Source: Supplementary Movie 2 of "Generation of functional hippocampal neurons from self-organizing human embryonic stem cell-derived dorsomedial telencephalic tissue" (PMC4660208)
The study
The authors grow human embryonic stem cells (KhES-1) as floating 3D aggregates, treat them briefly with CHIR 99021 (a GSK3 inhibitor that activates Wnt signalling) and BMP4 to steer them towards dorsomedial telencephalon, the region that forms the hippocampus, then dissociate them (days 73-103) and keep the cells in long-term flat culture.

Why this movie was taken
It is part of the functional tests of the dissociated cultures, at 4 and 8 weeks after dissociation. Cells are loaded with the calcium dye Fluo4-AM (green, brighter when intracellular calcium rises) and filmed live at 37 °C on a spinning disk confocal; no drug is mentioned for this movie. Frames were taken at 170 ms for 1 min. The clock at lower right is in seconds. One field is shown at a time; the first and last frames show different fields, so the two ages probably follow one another, with the clock probably restarting. Which age comes first is not labelled in the frames seen (4 weeks first is likely from the caption). No scale bar is visible.

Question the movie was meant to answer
What does calcium do over time in individual cells and across the field, and does this depend on culture age?

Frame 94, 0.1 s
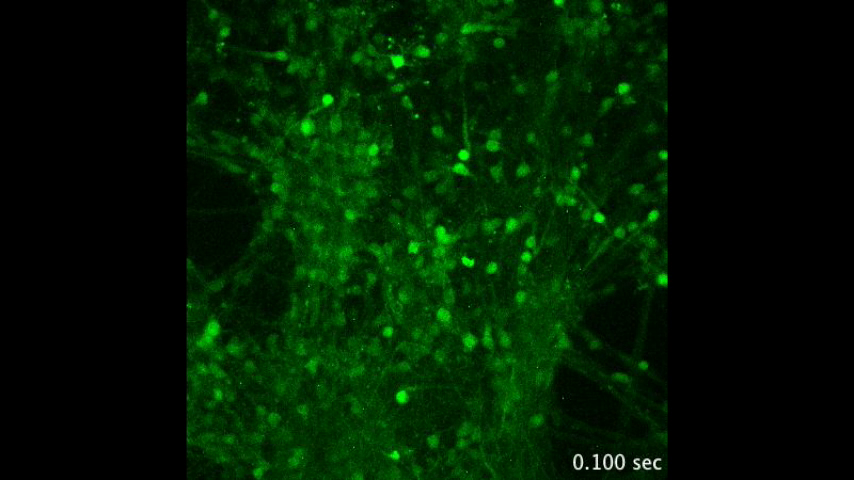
These are human neurons, probably with some progenitors and glia, that came from stem cells patterned toward the hippocampal primordium and have been rewiring themselves in flat culture since dissociation. Their rounded cell bodies crowd into thick, overlapping clusters, and cables of neurites fan out across the cell-free gaps, so the physical substrate for a network is present, although Fluo4 cannot show whether synapses have formed.

In neurons generally, resting cytosolic calcium is held near 100 nM by pumps and exchangers. Firing opens voltage-gated calcium channels, with NMDA receptors and internal stores adding more, so a burst gives a fast rise and a decay over about a second or longer. Glia and progenitors tend to give slower, store-driven waves. Sampling at 170 ms should catch bursts but not separate closely spaced spikes. The experiment asks whether cells fire spontaneously, whether they fire together, and whether this changes with culture age.

At this moment most somata sit at a dim, fairly even level, while scattered ones are much brighter, some with a lit process. Those could be active cells, but heavier dye loading, position in focus, or stressed cells with high calcium would look the same. One frame gives no baseline, so activity and synchrony remain open.

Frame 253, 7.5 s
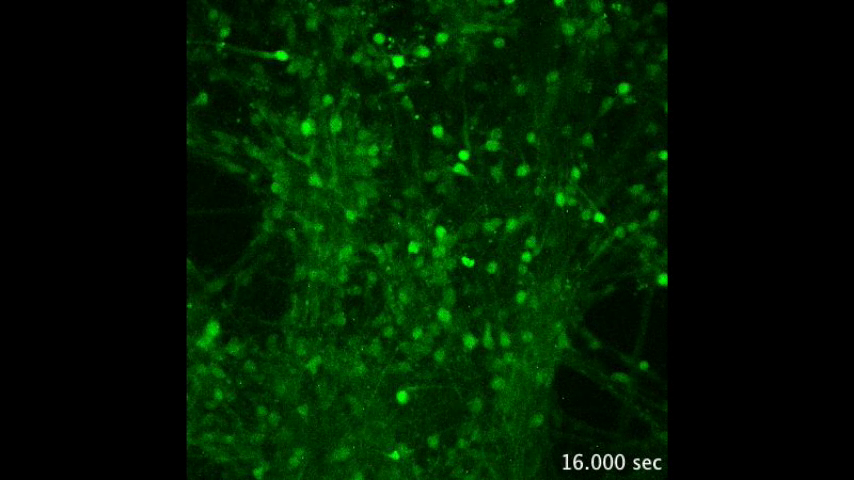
Individual cells are raising and clearing calcium spontaneously, each on its own schedule, over 16 s by the movie's clock. A cell with a long process starts dim, jumps within about 0.5 s at 6.5 s, and is still high now, with the process lit too, so calcium rose in the neurite as well as the soma, as expected of a firing neuron. Another soma jumps at about 2.5 s and stays up, while a bright one in the upper cluster holds until about 13 s and has now fallen partway. Their neighbours stay steady, which argues against focus drift.

Many of the high spells are not smooth. Steep jumps lasting a frame or two are each followed by a slower fall, with half of the rise gone in typically one to two seconds, and the next jump often comes before calcium has recovered, so the steps pile up into a plateau. That sawtooth fits bursts of spikes opening voltage-gated channels faster than pumps can clear the calcium. Slow store release alone would not readily give such steps, although the dye cannot exclude it in the smoother cells. No field-wide rise appears, so nothing yet shows network bursting. Several somata, including a compact, very bright one, barely change, so heavy loading or poor health probably explains some of the bright cells.

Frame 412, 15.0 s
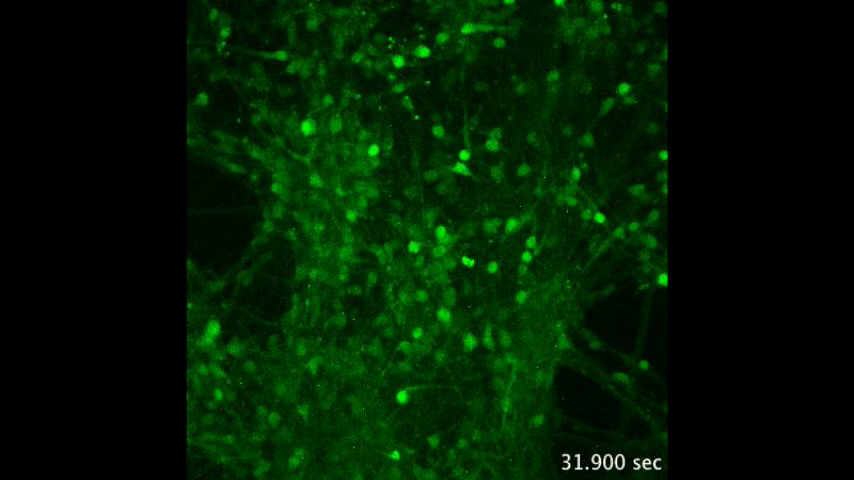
Individual cells keep cycling their calcium up and down out of step, and enough rises now end to show that these are reversible. The long-process cell stays high, with small ripples, until about 25 s, and has drifted back to its resting level in soma and neurite by about 31 s. A soma in the upper cluster climbs again at 17 s, stays high with brief dips until 27 s, then falls over several seconds as a close neighbour stays high. At the edge of the thick neurite tract, a soma makes two separate jumps, at 18.5 and 21.4 s, each complete in about half a second and mostly cleared two to three seconds later.

Within that tract, two neurons with lit processes overlap. One, with its soma, rises once at 22-24 s and is back at rest by 28 s. The other jumps with its process near 24, 28 and 31 s. Soma and process rising together, again and again, make spikes the likeliest driver, with pumps and exchangers restoring baseline between them. Recovery makes dying cells an unlikely source.

Activity is also thinning: somewhat more than half of the active cells were up at 17-25 s, and only about a third to two fifths are by 28-32 s. No network burst is visible, so this is a loose, slow ebb across many cells, not a shared event.

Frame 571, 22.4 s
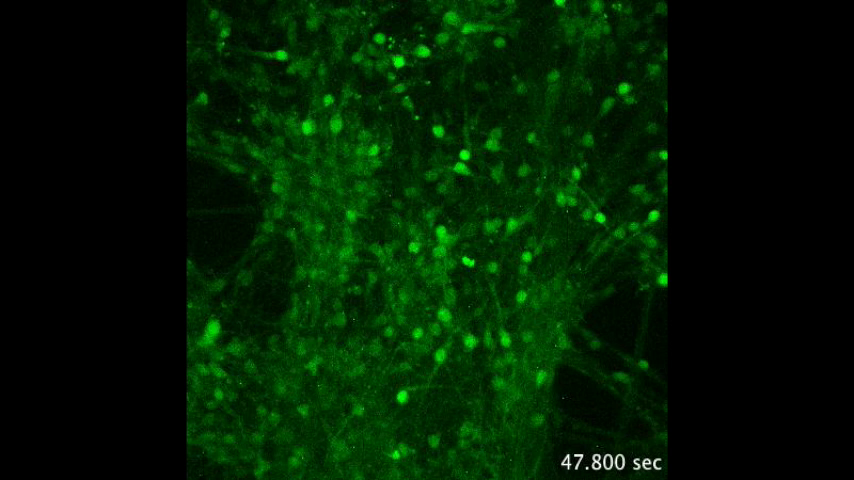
The cells are still raising calcium mostly on their own schedules. One spindle-shaped soma brightens along with its neurite from about 34 s, peaks at 37 s, fades by 43 s, and jumps again at 44 s with the neurite relit. This ties soma and process together across repeated events, which favours spike trains opening voltage-gated channels over a purely local rise, though the dye cannot confirm it.

Onsets are fast and recovery is slower. A soma with a process jumps from rest at about 42.5 s and stays high, while another fades from 32 to 40 s, interrupted by a smaller rise near 37 s. One in the upper cluster jumps at 35 s and stays high, with only shallow dips, to 48 s. Such holding most likely means that new spikes arrive before the last calcium has been cleared.

Separate somata are sometimes dim together at 40 s and bright together at 42 s, while the steady, compact bright cell does not follow. Each of these cells repeats its rises every few seconds, and over the full minute their jumps do not line up with one another, so this match is chance overlap and not evidence of shared synaptic drive. Cells are, however, becoming more active as a population: the share that are up grows from about two fifths in the mid-30s to nearly two thirds by 47 s.

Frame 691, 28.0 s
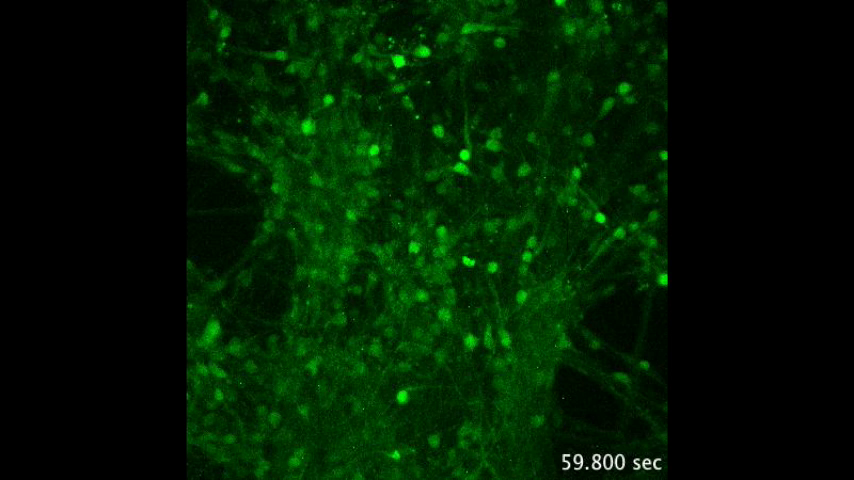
The 4-week culture ends its minute with the first sign of coordination, and then with a shared lull. At 48.1 s about 20 of nearly 70 clearly active cells, scattered across the field, jump within 0.3 s, where about five usually do. Local overlap of independent rhythms would rarely give so many, so some common drive, probably synaptic, reached about a third of the active cells. The rest keep their own timing or are falling, and it does not recur, so this is a partial network event, not a field-wide burst.

Activity then ebbs. About two thirds of the active cells are up at 48 s, but only about a quarter are by 54-58 s. A soma at the tract's edge, another with a thin process, and one in the upper cluster all fall between 51.7 and 53.8 s as part of this. Their calcium is cleared by pumps and exchangers once firing stops, mostly over one to a few seconds. Loss of excitatory drive, a change in a shared modulator or growing inhibition could quiet many cells at once. The steady compact cell keeps its level, which argues against focus drift or bleaching.

Two separated somata beside the tract are bright together at 51.7 s, dim by 54-58 s, and bright again at 59.8 s, but their jumps do not match earlier in the minute, so this is no evidence that they are connected. The lit process in the tract from 49 to 53 s belongs to the neuron that also fired at 22-27 s.

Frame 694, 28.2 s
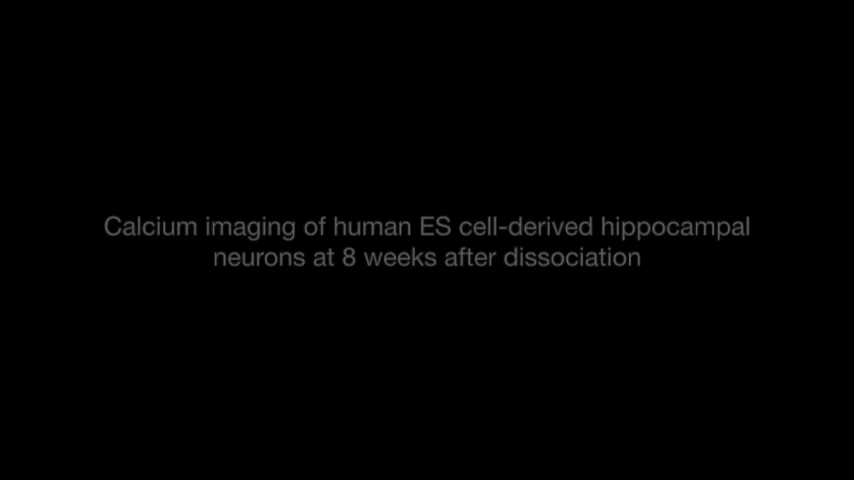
The cells themselves are not visible here, so the loss of Fluo4 signal says nothing about calcium. The card announces cultures 8 weeks after dissociation, and the opening card named the first field as 4 weeks, so the neurons followed so far were the younger ones. By that age many cells already raised and cleared calcium spontaneously, mostly on their own schedules, with slow shared swings in how many were active and one brief event that recruited about a third of the active cells.

In other cultures dissociated from human cerebral organoids, calcium transients were almost all unsynchronised at 16 days, and synchronised bursts appeared beside individual activity at 30 days (PMC6739638). Further weeks usually bring more excitatory synapses, which let one cell's firing recruit others. If that happens here, the older neurons should show sharper transients and more cells rising together. If they stay out of step, single-cell excitability may have matured without strong network coupling. Because the next field probably holds different cells, differences in density, dye loading or health could also mimic an effect of age.

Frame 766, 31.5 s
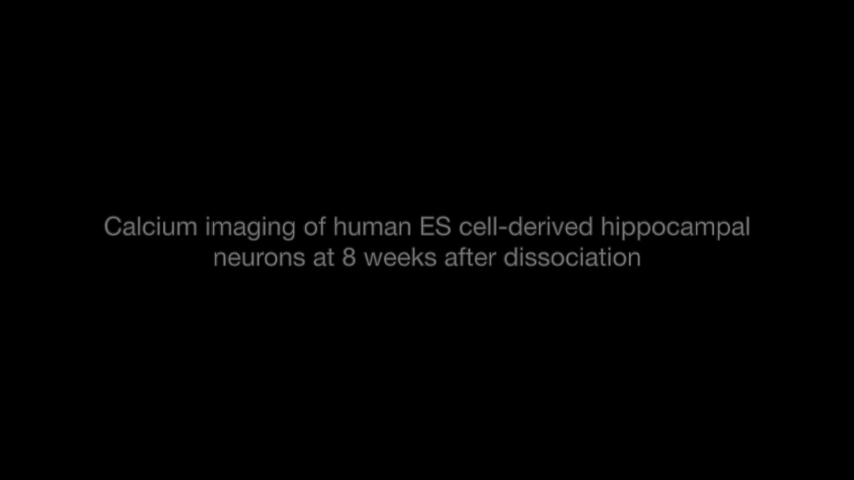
No cells have come into view during this interval; the card naming the 8-week cultures simply fades, so it adds nothing about calcium, and whether the extra four weeks changed the neurons' activity is still open.

When the older neurons appear, the most informative comparison will be timing rather than brightness, because Fluo4 intensity also depends on how much dye each cell took up. In the younger culture, single jumps lost half their calcium in one to two seconds or were stacked into plateaus of more than ten, and only once did about a third of the active cells jump together. If maturing neurons have gained stronger synaptic coupling, many separated somata and their neurites should rise together and recover together, repeatedly. If instead only their own channels and calcium clearance have matured, individual transients should become briefer while cells stay out of step. One field at each age could suggest either outcome but not establish it.

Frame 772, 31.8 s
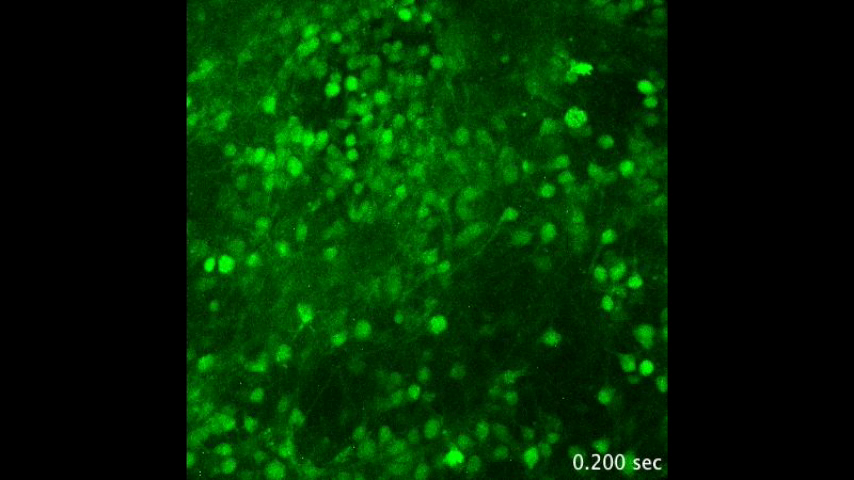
The 8-week neurons are now in view, and they look differently arranged from the 4-week field: many somata lie singly or in loose groups within a diffuse, fibrous mat, rather than in thick clusters joined by cables. Fine processes run through the mat, including a long one from a small soma near the centre, and a few cells have angular bodies with short processes, as neurons do. The haze between them is probably densely interwoven neurites, perhaps with glia, though out-of-focus dye would add to it. Such a mat could give each neuron more potential partners, but Fluo4 does not show synapses, and the arrangement may simply reflect plating or choice of field.

Calcium is high or dye loading heavy in scattered somata, while most are moderate. The clock has restarted at 0.2 s, so there is no baseline yet: this could be rest or part of a shared burst. A few very bright, lumpy cells may be unhealthy; staying constant while neighbours change would support that.

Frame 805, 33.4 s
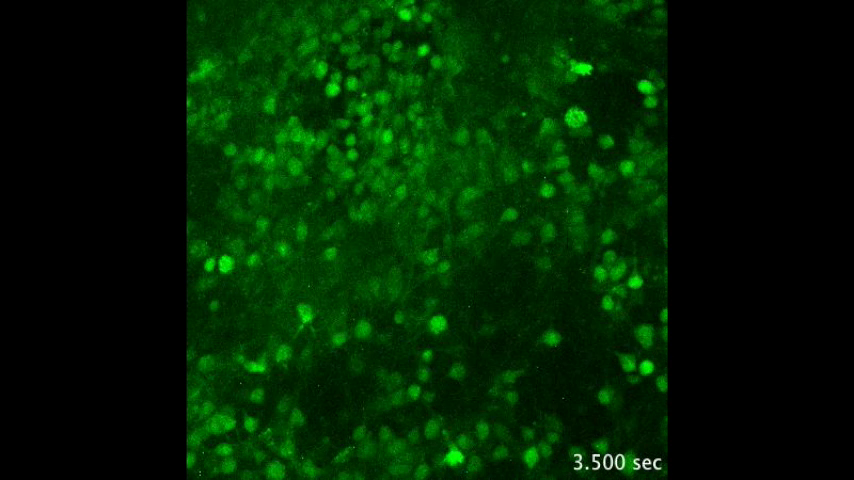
Many of the 8-week neurons now raise and clear calcium together, again and again; at 4 weeks only one partial event came near this. Somata in the dense group and the fibrous mat around them peak at about 0.2, 1.4 and 2.6 s and are low at 0.8, 2.0 and 3.5 s, so three shared bursts pass in this short interval, about 1.2 s apart. The first view therefore caught a shared burst, not rest. The long process near the centre follows too, so neurites take part.

The size of the swing differs greatly from cell to cell. Much of the dense group changes strongly, many moderate somata outside it change a little, and one large, lumpy cell is almost steady, consistent with poor health or heavy loading. Simple illumination flicker would scale every cell alike, so the bursts are calcium. Two very bright cells at the near edge do swing with the network, so brightness alone does not mark an unresponsive cell.

Recurrent excitatory synapses probably recruit these cells, with falling release, adaptation or inhibition ending each burst. Coupling is incomplete: a few somata, including one at the top of the dense group, are brighter at 3.5 s as their neighbours dim.

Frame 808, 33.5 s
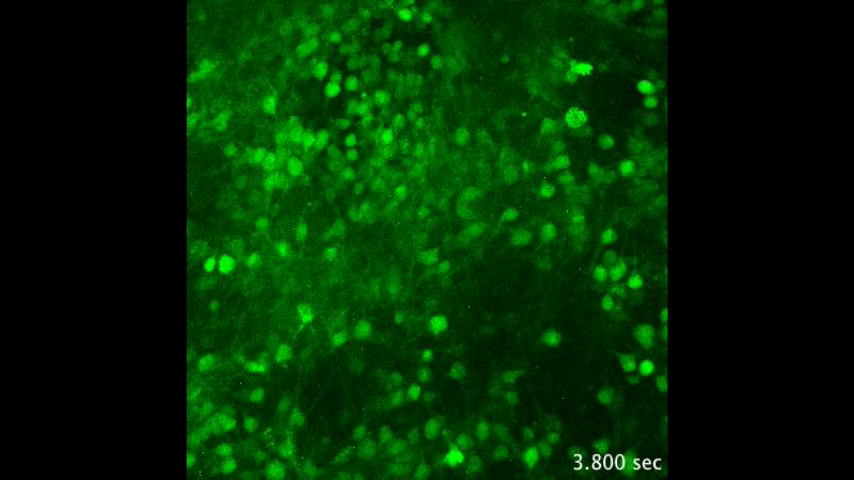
The 8-week network fires together again: calcium rises within 0.3 s, no more than about two imaging frames, in many somata of the dense group and in the fibrous mat below them. Fine processes between these somata now stand out, so their neurites fill with calcium at the same time.

A rise this fast over many cell widths is hard to explain by a glial or store-driven wave, which usually takes seconds to spread. It fits spikes passed on by synapses, opening calcium channels in soma and neurite almost at once, although no blocker tests this here. No travelling front can be followed, so the sampling does not show which cells led.

Recruitment is graded and reaches beyond the dense group. On that group's side of the field about five in six somata brighten by more than a tenth, and even on the far side more than half do. The cell with forked processes below the active group rises only slightly, and part of that could be light from the mat above or below it. One very bright cell at the near edge brightens clearly, so not all such cells are unresponsive.

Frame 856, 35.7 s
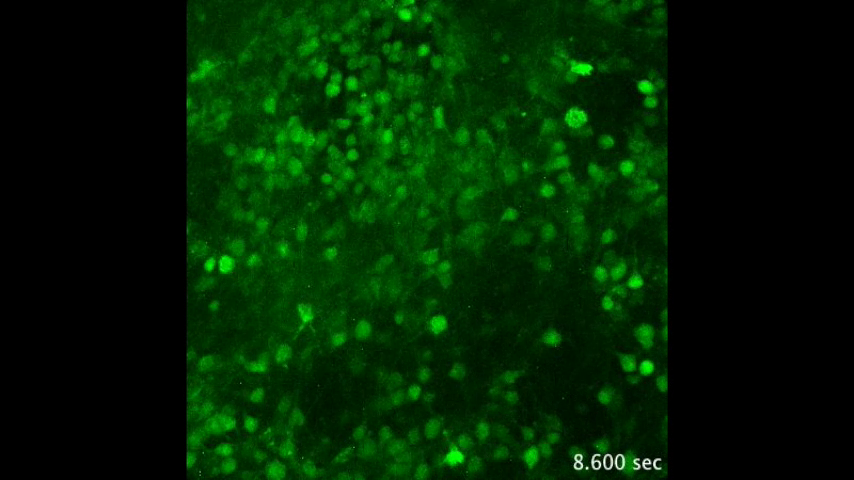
The 8-week network keeps bursting, and its rhythm is becoming clear. The same somata and the fibrous mat around them peak at 3.8, 5.3, 6.5 and 7.7 s and are low at 4.7, 5.9, 7.1 and 8.6 s; the intermediate level at 6.2 s is the upstroke of the 6.5 s burst. Each rise takes about half a second or less and clears within about a second, so bursts are probably brief spike volleys recurring every 1.2-1.5 s, each ended by adaptation, inhibition or transmitter depletion.

Recruitment spans the field: several separate somata across the mat, toward the far side, also dim by 8.6 s, and a process there stands out at the peaks.

Two somata in and beside the dense group behave differently. They begin to rise just after 5.3 s and stay raised through the troughs to the end, with the shared rhythm only a ripple on top, so cells still run slower calcium plateaus, from sustained firing or store release, alongside the network bursts. Their independence also argues against fluctuating illumination.

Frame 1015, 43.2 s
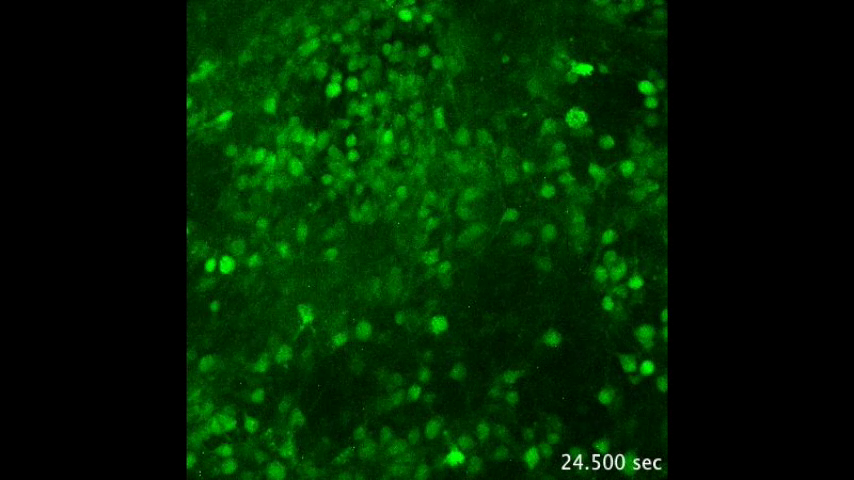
The 8-week neurons keep sharing bursts without a pause: twelve pass between 8.6 and 24.5 s, at intervals of 1.2-1.8 s, in the dense group and the mat around it. A rhythm this even suggests that each burst leaves the circuit refractory, through adaptation or transmitter depletion, for about a second before it can be re-ignited.

Single cells run much longer calcium episodes of their own. An elongated soma at the outer edge of the dense group is near rest until 16.4 s, lights up with its process on the burst at 17.0 s, and is still bright at 24.5 s. While it is up, its calcium peaks again with or just after most bursts and falls between them; before, from 9 to 16 s, the same bursts moved it only slightly. The network may therefore have triggered the episode, but what changed at 17 s is probably the cell's own readiness to fire, for example a sustained depolarisation that lets each input evoke spikes.

On the group's opposite side, an elongated soma, probably one of the plateau cells noted earlier, dims from 11 s and rises again from about 23 s, bright by 24.5 s. Its plateau is therefore reversible and recurrent, which makes cell damage unlikely.

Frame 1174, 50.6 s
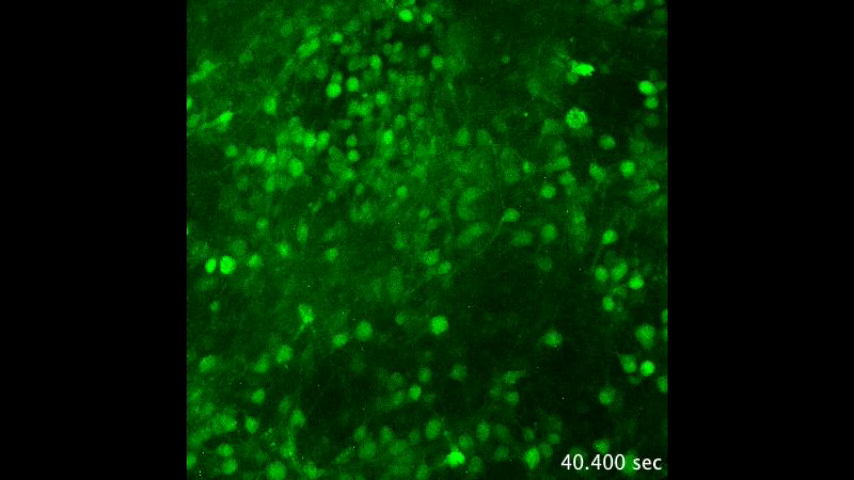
The 8-week neurons continue their shared bursts, another twelve between 24.5 and 40.4 s, while individual cells switch longer episodes on and off. The interval stays at 1.2-1.8 s, and the long process near the centre stands out with the bursts. Recurrent synaptic drive still fits best.

The elongated soma at the group's outer edge shows how a cell can tune in and out of the network. It stays in its bright episode until just after 30 s, falls by 31-32 s, and then lets five bursts go by with only faint ripples, part of which may be light from the surrounding mat. At 38.9 s the next burst lights it fully, doubling its signal, and the burst at 40.1 s drives it again. Input alone therefore does not suffice; probably the cell must also be in an excitable state, which it enters and leaves over many seconds.

The opposite elongated soma is fading by 27.2 s and at rest by 30 s as the network keeps bursting. Another soma brightens at 32.6-35.0 s and then fades, so cell-specific firing or store release persists alongside network coupling.

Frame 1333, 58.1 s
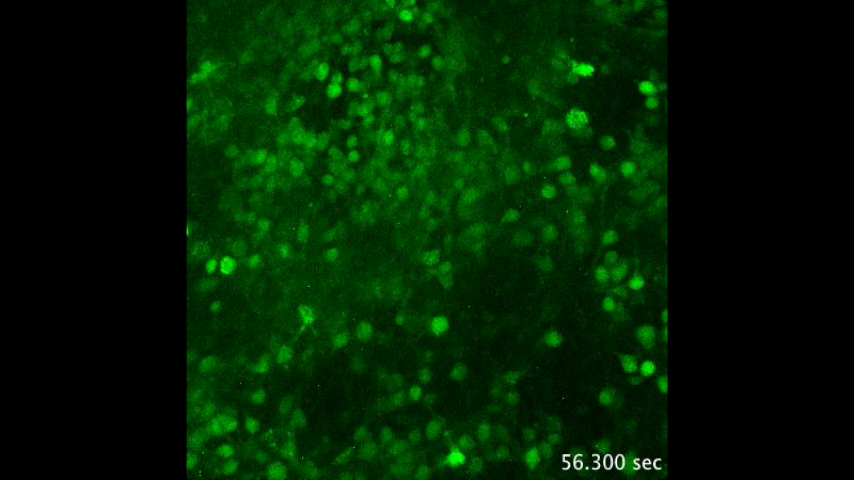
The 8-week network keeps bursting together, ten more times between 40.4 and 56.3 s. Somata, the fibrous mat and the curved process above the dense group follow the same pattern, and several separate somata on the far side are also dimmer at the end. The intervals average about 1.6 s, slightly longer than at the start, while the rises reach similar levels, suggesting that clearance and transmitter supply still recover between bursts. The swing is a large fraction of the signal in some cells and a few per cent in others, including a large, lumpy bright one, so changing illumination is not the cause.

The elongated soma at the outer edge stays in one bright episode from 38.9 s until about 54 s. Its lower moments, as at 45.8 s, are the gaps between bursts: it peaks with or just after each burst and decays a little more slowly than the mat, so it can look bright, as at 48.2 s, when the shared signal is already low. It then drops to rest while the network continues, so the network times its transients but does not keep the episode going.

A small soma nearby, which had only rippled with the bursts, steps up at about 52-53 s and stays raised, still rippling, as its neighbours recover, probably through its own extra firing or store release.

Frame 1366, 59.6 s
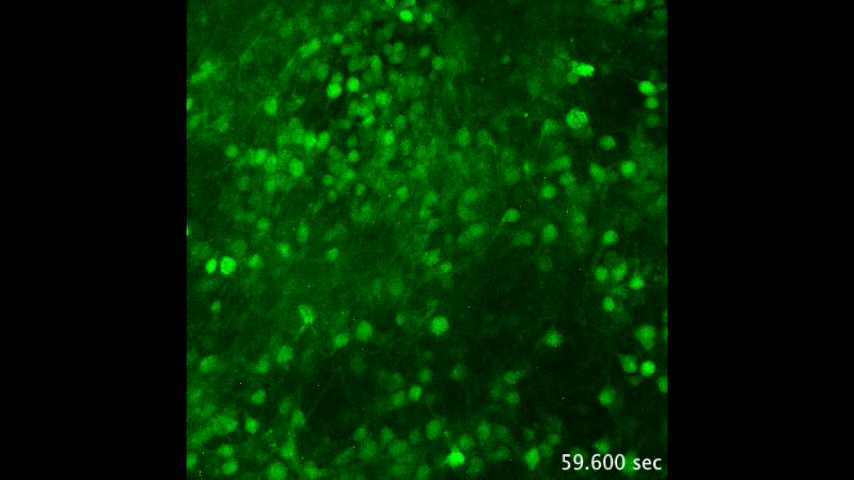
The 8-week network ends its minute still bursting together. In the dense group and surrounding mat, calcium peaks at 56.6, 58.1 and 59.3 s and is low at 56.3 and 58.7 s, with an incomplete trough near 57.3 s. That makes about 44 shared bursts in the minute, one every 1.4 s on average. The upstrokes take about 0.3 s, which fits synaptic recruitment, and the curved process and elongated soma above the group light up again with the last burst.

Single cells still add their own timing. One soma in the group fades from 57 to 59 s across bursts, while its neighbour reaches its highest level at 58.4 s and stays above its starting level through the trough that follows. The elongated soma at the group's outer edge stays near rest, barely moved by these bursts.

So coupling has probably strengthened since 4 weeks: nearly all somata outside a few exceptions now carry the shared rhythm, some strongly and some faintly, whereas the younger field showed one partial event. One field per age cannot establish that, and some of the faint ripples may be light from the mat.

